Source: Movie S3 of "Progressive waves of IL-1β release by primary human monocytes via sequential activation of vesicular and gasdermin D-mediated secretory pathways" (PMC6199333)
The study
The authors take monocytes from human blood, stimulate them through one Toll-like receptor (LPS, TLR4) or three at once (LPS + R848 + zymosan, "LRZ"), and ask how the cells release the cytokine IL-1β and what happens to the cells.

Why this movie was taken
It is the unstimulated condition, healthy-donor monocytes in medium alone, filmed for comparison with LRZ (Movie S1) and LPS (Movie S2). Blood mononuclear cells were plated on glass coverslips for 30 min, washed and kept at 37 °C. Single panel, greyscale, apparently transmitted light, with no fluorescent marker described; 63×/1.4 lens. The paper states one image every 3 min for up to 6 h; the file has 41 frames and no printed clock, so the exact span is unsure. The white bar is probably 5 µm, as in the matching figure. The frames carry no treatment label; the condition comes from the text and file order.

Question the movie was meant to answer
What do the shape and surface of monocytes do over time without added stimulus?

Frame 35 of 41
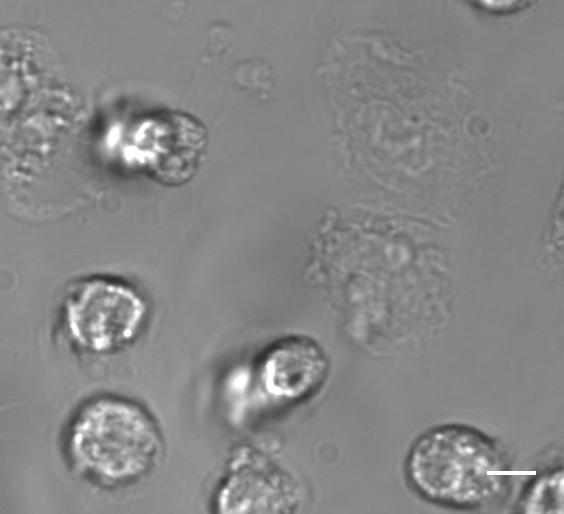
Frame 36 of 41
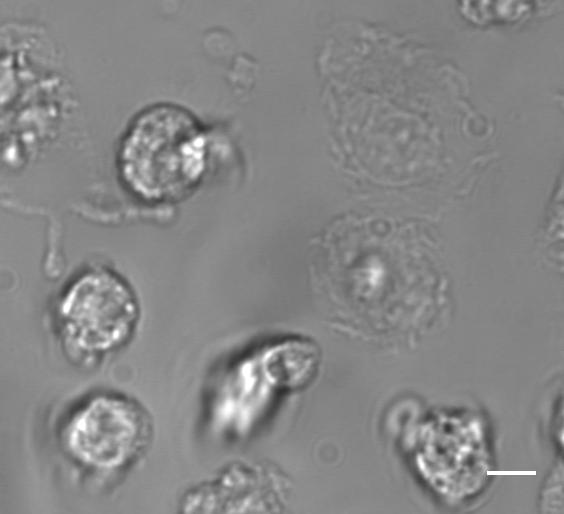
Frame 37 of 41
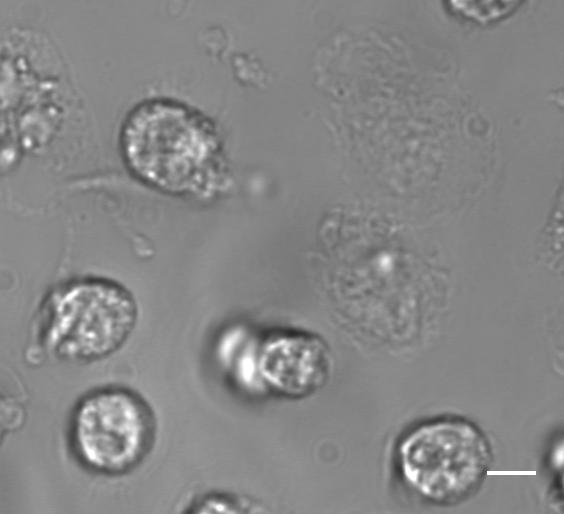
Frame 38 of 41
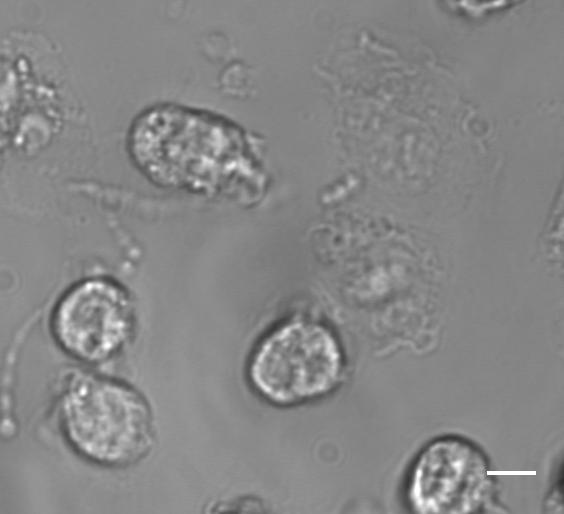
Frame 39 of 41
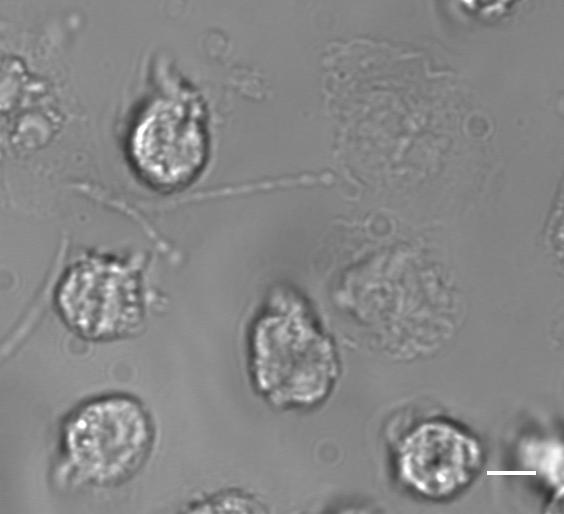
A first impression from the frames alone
A flat cell in the unstimulated control condenses while long beaded strings appear beside it and break into small bodies. Seen: after about 34 nearly steady frames the cell's body becomes coarse and granular (frames 35-36). Beaded strings up to about 18-20 µm long lie nearby in frames 36-39, and mostly scattered small bodies remain by 41. Established: apoptotic monocytes can form beaded apoptopodia that fragment into apoptotic bodies (PMC4490561). Inference: this cell dies by an apoptosis-like route without added ligand. That matters because a control with its own death and vesicle-like debris sets the baseline for any claim that release goes with shape change or vesicles. Neither the attachment to the cell nor the death is proven.

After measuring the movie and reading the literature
One control monocyte falls apart into beaded strings
In the movie meant to show resting human monocytes, one of three flat cells turns coarse and beaded strings up to about 19 µm long appear at its edge and break up within minutes, which looks like, but is not proven to be, a known form of spontaneous apoptotic break-up.

Movie S3 is the control, meant to show that monocytes left in medium alone keep their shape. Of the three flat cells in view throughout, two do and one does not. That one cell carries no death marker, is cut by the frame edge, and is followed for only about 15 minutes after its strings appear, so its death is inferred from shape.

For 31 frames its texture varies little. From frame 32 a thin scalloped rim spreads from its lower side, and by frame 36 its body is coarse and granular, about 11 standard deviations above its earlier level. The other two flat cells stay within 3, and brightness is constant, so this is not focus or lighting. In frame 35 the rim is continuous with the cell; in frame 36 a string lies along it; then strands reach out in several directions. The longest measures 19 µm. None of 34 earlier frames has a comparably continuous line on those paths. Rows of beads and loose bodies remain in frames 40-41.

Some measurements are weak. The bead finder also fires on empty glass, so only the longest string clearly exceeds background; beading rests mostly on the pictures. The coarse texture partly subsides, and the count of loose bodies returns to its earlier range in the last frame.

The pattern resembles beaded apoptopodia, reported in primary human monocytes dying spontaneously without serum (PMC4490561). Spontaneous apoptosis of cultured monocytes is ordinary (PMC4029313). I put this explanation at about 80%; retraction fibres or a cell outside the frame remain possible. In the LPS movie one of three cells sheds similar strands after large blebs. In the two other movies cells balloon, and I saw no beaded strings in the frames viewed.

The authors report no significant change in untreated cells and cite this movie. Their Fig. 3c crops a healthy neighbour. By eye its '6h' panel is frame 37, when strings are already out beside it, and its '0' panel is frame 27, which fits poorly with a movie of 4 to 6 h. I could not place the third panel. Untreated LDH near 16% at 6 h shows some background leakage. Fig. S3 and Fig. 6 add nothing on this point.

One cell gives no rate and does not overturn the paper's contrast. What remains is a caution: this control contains one probable death with vesicle-like debris, of a known type. Annexin V and a caspase reporter, with whole cells counted, would settle it.

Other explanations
1. Retraction fibres or tracks of a living, withdrawing cell: about 10%. For: the granular part draws inward from a thin sheet and texture partly recovers. Against: strands first extend outward past the old edge (frames 36-39), then fragment.
2. Strings from a dying cell just outside the field: about 6%. For: the cell is cut off and one strand reaches the frame edge. Against: the rim on this very cell in frames 32-35 precedes the strings and sits where the first appears.
3. Drifting fibres, microbes, or membrane pulled by the motile round cells: about 3%. For: a round cell touches the edge in frames 35-36. Against: several strands in different directions within two frames, none before, breaking up within minutes.
4. Pyroptosis: about 1%. In S1 and S4 cells balloon; not seen here.
5. Focus or light artefact: under 1%.

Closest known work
Nearest: PMC4490561 (opened), discovery of beaded apoptopodia. SAME: primary human CD14+ monocytes dying spontaneously, beads on a string, fragmentation. DIFFERS: serum-free there, complete medium (RPMI with 5% FCS in the general culture method) here; annexin V shown there. Left as new: only one further, unproven instance in serum-containing medium.
PMC7210108 (opened): same structures in THP1 and primary monocytes; trigger is influenza infection.
PMC12817897 (opened): influenza-infected THP-1 macrophages, pyroptotic ghosts or beaded apoptopodia, imaged every 5 min; infection and cell line differ.
PMC4029313 (opened): spontaneous apoptosis of healthy-donor monocytes, 32.4% at 16 h; no string imaging.
PMC6288192 (not opened, search only): apoptotic disassembly of THP-1 cells and gasdermin E.

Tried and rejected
Ridge detector: fires on ruffles in almost every frame, rejected. Bead counting as proof of beading: background paths give up to 7 peaks, so demoted. Small-body count: rises modestly and is back in range at frame 41, weak. Phase-correlation drift: unstable because moving cells dominate; fixed dust rings show no clear drift by eye. Focus or exposure artefact: rejected. Search for the 5h45 panel: not found.

